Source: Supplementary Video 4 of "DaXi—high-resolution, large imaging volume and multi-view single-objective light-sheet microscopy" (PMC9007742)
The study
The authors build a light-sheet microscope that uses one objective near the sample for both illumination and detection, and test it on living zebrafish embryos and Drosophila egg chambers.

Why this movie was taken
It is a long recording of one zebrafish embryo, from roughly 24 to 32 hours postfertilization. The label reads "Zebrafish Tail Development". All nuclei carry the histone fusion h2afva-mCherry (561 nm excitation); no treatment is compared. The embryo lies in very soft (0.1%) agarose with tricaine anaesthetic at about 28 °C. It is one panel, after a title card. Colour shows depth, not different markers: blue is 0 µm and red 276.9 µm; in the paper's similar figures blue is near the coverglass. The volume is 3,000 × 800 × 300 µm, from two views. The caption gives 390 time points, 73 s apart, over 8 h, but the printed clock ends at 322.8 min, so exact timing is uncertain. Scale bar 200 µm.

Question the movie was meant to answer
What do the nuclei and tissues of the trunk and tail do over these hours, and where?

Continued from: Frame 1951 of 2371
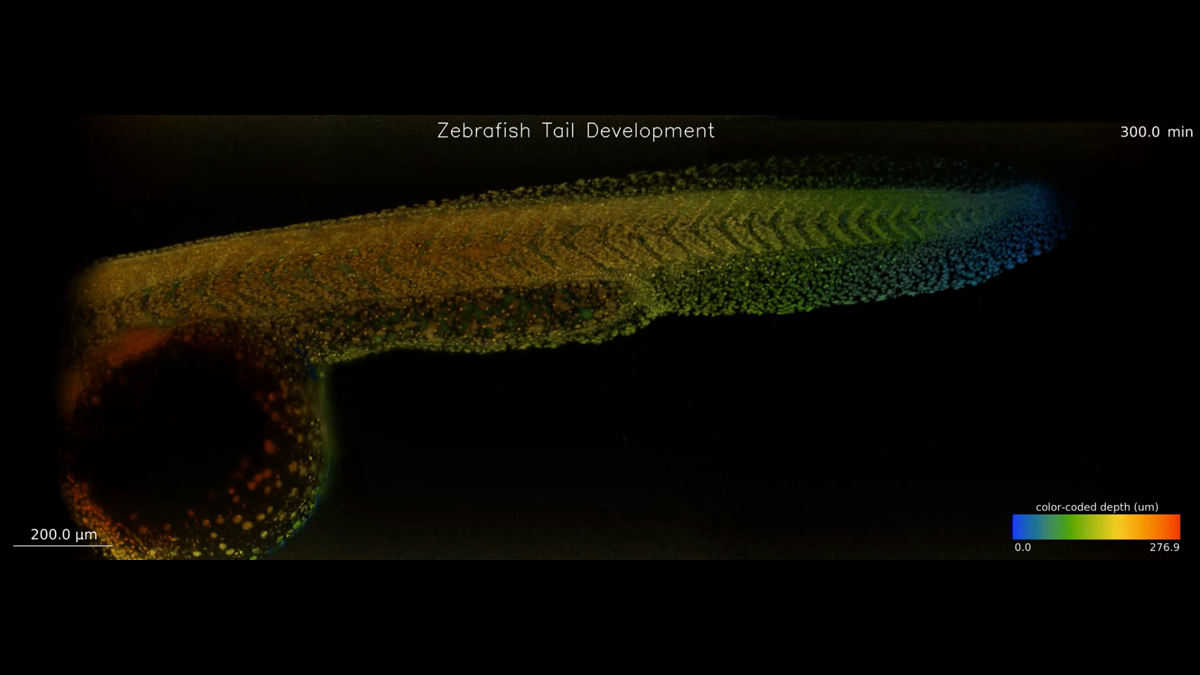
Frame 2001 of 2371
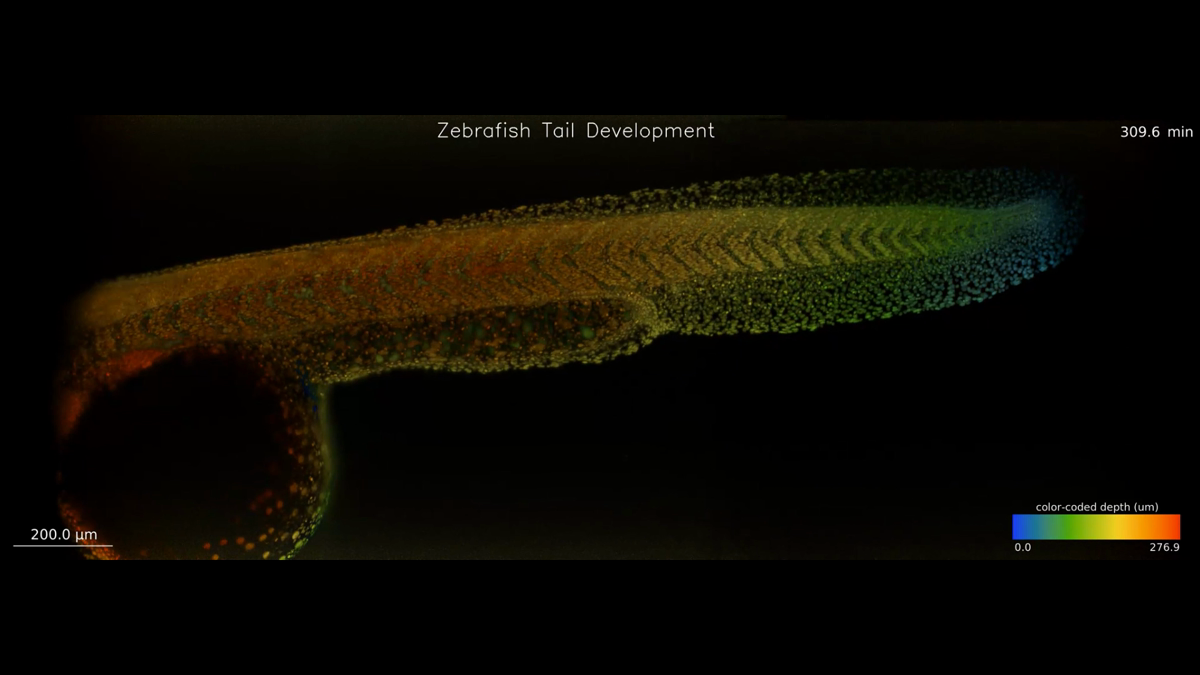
The embryo holds nearly still until 307.2 min, then drops ventrally as a whole body by 308.4 min. The anterior trunk, yolk extension and vent all move about 40-45 µm, so this is closer to a translation than the earlier pivots. Trunk and tail also read about 20 µm deeper together, and stay there through 309.6 min. The body probably slipped in the soft agarose, although a twitch could have triggered it. A strip of caudal fin-fold nuclei looks detached at 308.4 min but is continuous again one step later, suggesting motion during the scan rather than tearing.

The fin-fold margin around the tip now shows nuclei that were faint or missing before, supporting my view that they had been clipped at the shallow limit. The apparent 20 µm tip advance is therefore mostly uncovered tissue: myotomes near the tail end move only about 7 µm tailward and the vent about 4 µm, near what growth and the slip would give. Lower yolk nuclei leave the imaged field, while the chevrons keep their order. The lateral line primordium stays compact through the slip, so the jolt did not scatter it.

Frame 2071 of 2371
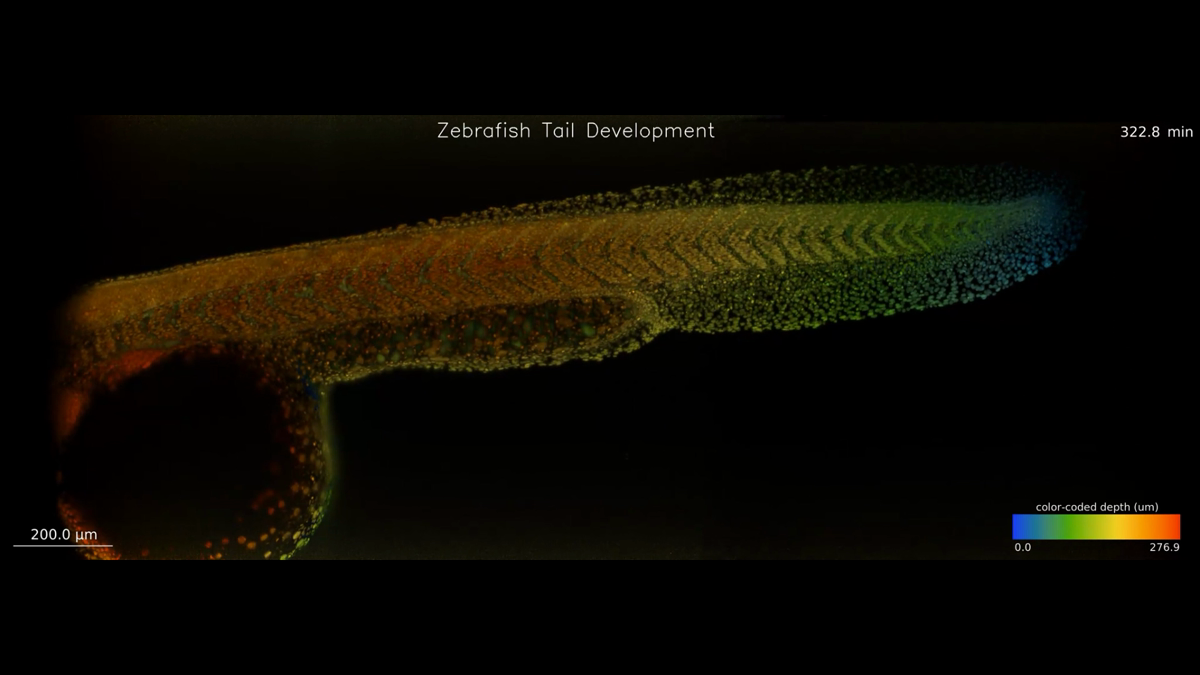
The embryo settles after its slip, and its slow processes carry on. From 309.6 to 322.8 min the vent and tail rise about 4-8 µm and the tail tilts slightly toward the coverglass. Slow rebound of the agarose and axis explains this most simply. Vent-to-tip length gains about 4-5 µm, close to measurement error but in line with the earlier 20-25 µm per hour.

The lateral line primordium moves on by roughly 20 µm. By the last printed time its front lies over the yolk extension, about 300 µm ahead of the vent, while the chevron apices behind it are crisp. In other embryos it takes about a day to reach the tail (PMC7688310), so most of its journey over the tail is still to come.

The anterior trunk becomes slightly clearer at its front end: a line of surface nuclei borders the back, above a dense dorsal band that is probably spinal cord, with segmented myotomes beneath. This was too abrupt for differentiation, so less motion or better focus is likely.

Yolk nuclei, chevrons and fin-fold nuclei keep their arrangement. The repeated slips have thus left the tissues visibly intact, although divisions and new segments remain unresolved.

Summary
Two slow processes run through many abrupt body movements. First, the tail lengthens as an intact tissue with ordered myotome chevrons. Between the printed times 68.4 and 322.8 min, vent-to-tip distance grew by roughly 95 µm, about 20-25 µm per hour in projection; tail myotomes stretched steadily at about 3% per hour. In other embryos, notochord vacuolation drives such stretching of formed segments (PMC8327291); it is not visible here. Second, a packed cluster of nuclei, almost certainly a lateral line primordium, migrates along the mid-flank, about 390 µm past the myotomes from 94 to 323 min, near 100 µm per hour.

The tail also lifts dorsally. Much of this is the whole axis pivoting; the axis was nearly straight from the start, and a few degrees of dorsal bend gained by 241 min partly reversed. This need not be growth.

Abrupt movements interrupted: whole-body slips near 58 and 308 min, a jerk near 94 min, and sideways tail swings near 133, 159, 184 and 194 min. Residual twitching or yielding gel could cause them. Apparent re-centring at 73 and 104 min revealed or hid nuclei without tissue change. All rates rest on the printed clock, which may not match the stated acquisition.

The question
The movie answers partly. At tissue scale, nuclei show the post-vent tail lengthening, with chevrons retaining their order and fin-fold nuclei travelling with the axis. Compare frames 976, 1371, 1691 and 2071; frames 746, 931 and 2001 show body movements that must be separated from growth. The primordium's path is clear from frame 921 onward: follow it through 1111, 1371, 1691, 1951 and 2071 against the chevrons. Chevrons become clearer toward the tip, but changing viewing angle prevents me from calling these new segments. At cell scale it does not answer: divisions, neural crest movement, neuromast deposition and tailbud cell fates cannot be resolved in this projection. The original volumes might.

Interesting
Elongation is regional. From 104.4 to 322.8 min myotomes behind the vent stretched by about 12%, whereas those over the yolk extension stretched by only about 4%. Notochord expansion may by now be acting mainly behind the vent. I am moderately sure; tilt could distort the comparison. Tracking nuclei in three dimensions, with a notochord membrane marker, would test it.

Only one primordium is seen, and it reads deeper than the muscle and vanishes when the body sinks too deep, so it probably lies on the deeper flank. It crosses about five myotome borders without obvious pauses, and a looser trail follows it late on. Confidence is high for migration, low for the trail being a forming neuromast. A primordium membrane marker would decide.

The ventral fin fold broadens, from about 148 to 180 µm below the axis between 104.4 and 322.8 min, yet its nuclei are not more widely spaced in projection. Cells may be added or moved in as it grows, but a body roll could expose more of the fold. Confidence is low. Cell outlines and division counts within the original volumes would decide.

The sideways tail swings hold for minutes before reversing. Residual motor activity might trigger bends that the soft gel then holds. Confidence is low to moderate. Calcium imaging of muscle, or comparison with paralysed embryos at the same gel concentration, would separate contraction from slipping.

